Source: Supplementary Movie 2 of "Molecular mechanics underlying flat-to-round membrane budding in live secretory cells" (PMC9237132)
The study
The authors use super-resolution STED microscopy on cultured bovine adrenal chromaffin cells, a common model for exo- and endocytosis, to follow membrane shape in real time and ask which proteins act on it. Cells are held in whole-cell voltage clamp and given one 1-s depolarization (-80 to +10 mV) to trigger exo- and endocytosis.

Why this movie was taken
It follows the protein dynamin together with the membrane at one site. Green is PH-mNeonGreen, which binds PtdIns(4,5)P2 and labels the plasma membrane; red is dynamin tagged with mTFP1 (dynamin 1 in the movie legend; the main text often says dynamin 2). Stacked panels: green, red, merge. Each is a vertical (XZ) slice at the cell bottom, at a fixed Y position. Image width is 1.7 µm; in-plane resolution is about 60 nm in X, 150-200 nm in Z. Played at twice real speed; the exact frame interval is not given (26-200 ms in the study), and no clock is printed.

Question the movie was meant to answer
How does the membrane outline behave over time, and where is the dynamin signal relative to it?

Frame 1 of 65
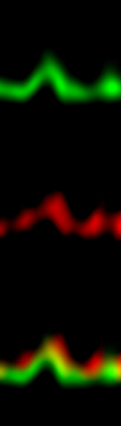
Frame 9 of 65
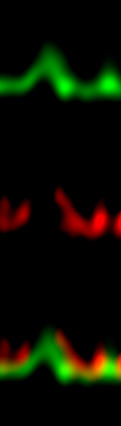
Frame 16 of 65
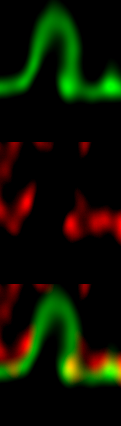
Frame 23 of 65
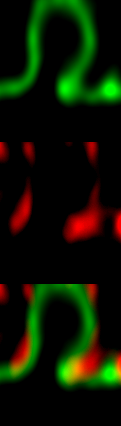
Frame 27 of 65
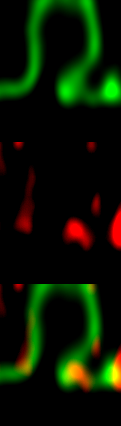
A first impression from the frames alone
Dynamin clears from the tip shortly before the pit starts to grow. Frames show: dynamin caps the tip in frames 1-4, becomes diffuse in frame 6 and has left the apex by frames 8-9. The long inward climb begins around frames 9-10. The tip is pointed with a faint taper in frames 2-6 and rounds into a dome by frame 13. The notes record both changes but do not link their order. Inference: a dynamin-rich tip may hold the Λ in a stable, pointed shape, and losing it may release growth or let an actin pull spread over a wider area. This would be a role opposite in sign to later constriction. One event cannot separate cause from coincidence.

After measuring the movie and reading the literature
Dynamin slides off pit tip near growth onset
At one pit in one stimulated secretory cell, the protein dynamin slid from the centre of the tip to one side about two frames before the pit began to deepen, but the printed figure puts both after the same electrical stimulus and dynamin stayed beside the tip during the first growth, so there is no evidence that its departure released the pit.

No causal test was possible: the material holds one dynamin-labelled growing pit in one slice. What follows is one of one.

When a chromaffin cell is stimulated, shallow dents in its membrane can deepen into pits. The source paper argues that actin, helped by dynamin, pulls from the tip. Here a dent sits still with dynamin over its tip, and the first reader saw dynamin leave shortly before growth.

At the exact centre of the tip this is right. Signal holds near 112 grey levels for five frames, then falls to 73, 27 and 1 in frames 6 to 8; all 12 boxes tried put half-loss at frame 7. Height is 222±20 nm through frame 8, 295 nm at frame 9 and 420 nm at frame 10, and the rise survives a different height reference. The centre therefore clears about two frames early.

The wider claim weakens on inspection. Dynamin slid sideways by about 200 nm, and on the right flank it stayed level with the tip, within 14 nm, during the first two growth frames; it fell behind only from frame 11. Some signal also returns at frame 10 in wide boxes, the membrane base line shifts as growth begins, and clipping makes 'absent' mean below a display floor. The claimed lasting change from pointed to rounded tip is not there.

The printed figure of this event puts the stimulus before both the displaced dynamin and the growth. A shared response to the stimulus, with movement in or out of the slice, explains the order most simply; that is inference. Inhibitors of dynamin reduce pit formation, and the authors report dynamin rising with growing pits in 11 of 11 events, neither of which suits a brake. The neighbouring bump, which I first counted in favour of a brake, is not a clean control and is withdrawn.

What remains is small. In the paper's own example most of the climb, frames 11 to 15, shows no dynamin near the tip, while its box averages hide this and its text does not remark on it. Static pits with swapped labels show variable dynamin near the tip. The closest opened work beyond the source describes early dynamin flickering at coated pits; nine searches found no report of tip clearance before growth.

Decisive test: fast volume imaging of tip dynamin in many preformed pits, growing and not, aligned to both the stimulus and growth onset.

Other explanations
1. Plane or Z shift alone, about 20%. For: fixed Y; 3-px base-line shift at f8-10; dynamin ring patchy along Y every 100-200 nm in Fig. 3d; pit-band red not conserved. Against: green outline continuous; red already falling at f6-7; growth continues far beyond any shift.
2. Dynamin at the tip holds the pit and its loss releases growth (first reader), about 5%. For: the apex-centre lead. Against: red on the flank stays level with the tip through the first roughly 200 nm of growth; no lasting shape change; the stimulus comes first; dynasore and K44A reduce flat-to-pit transitions, although inhibiting GTPase is not removal; the authors report dynamin height rising with the pit in 11 of 11 events.
3. Noise or clipping, about 6%. Against: 4.7 SD at f7 and more than 10 empty frames. For: frame 3 dip, partial return at f10, zero floor.
4. FRET from mTFP1 to mNeonGreen hiding tip dynamin, about 4%. Discussed by the authors; Supp. Fig. 8c with swapped labels shows tip-associated dynamin varying among 3 shown pits, which neither proves nor excludes it here.

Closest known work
Nearest: PMC9237132 (source; opened). Same event and cells; prints the images, reports dynamin rising with growing pits, and proposes it bundles actin to pull. Left as new: only the unremarked order at this one pit.
PMC3323523 (opened passages): dynamin flickers on and off early clathrin-coated pits independently of actin; cites an earlier proposal that dynamin restrains endocytic actin, but itself finds positive feedback. Differs: small coated pits, no tip position.
PMC5927468 (opened passages): active dynamin 1 at low levels speeds early coated-pit maturation; opposite sign to a brake; no tip imaging.
PMC12526769 (opened passages): same lab; depolarization converts PI(4,5)P2 to PI4P, driving dynamin-mediated pore closure; supports a stimulus effect, concerns pores.
PMC11166961 (opened passages): same lab; clathrin at pores; no tip clearance in the passages read.
PMC11094030, PMC3728620 (abstracts only): activity-dependent dynamin 1 recruitment or dephosphorylation.
Nine searches gave no paper on dynamin clearing a pit tip before growth; they match titles and abstracts only.

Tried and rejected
Bleaching: unlikely, signal elsewhere persists and rises. Tracking error: 12 of 12 boxes and a fixed box agree. Panel misregistration: merge identical. Base-line drift as the cause of the height rise: the rise survives with the bump as reference. Tip rounding: no sustained change. Neighbouring bump as a non-growing control that keeps dynamin: withdrawn; red is 50-109 in f1-22 without growth, but its red later falls (block means 105 to 39) and its apparent height rises to 547 nm, probably because the big pit's wall enters the box. First top-of-dynamin measure after f11: streaks entered the mask, so it was restricted to the right side; its f16 value is again not trusted. Neck gap as a clock: too noisy. Actin hand-over: Movie 1 shows faint Lifeact at a low pit's tip, but no dynamin, so no test.

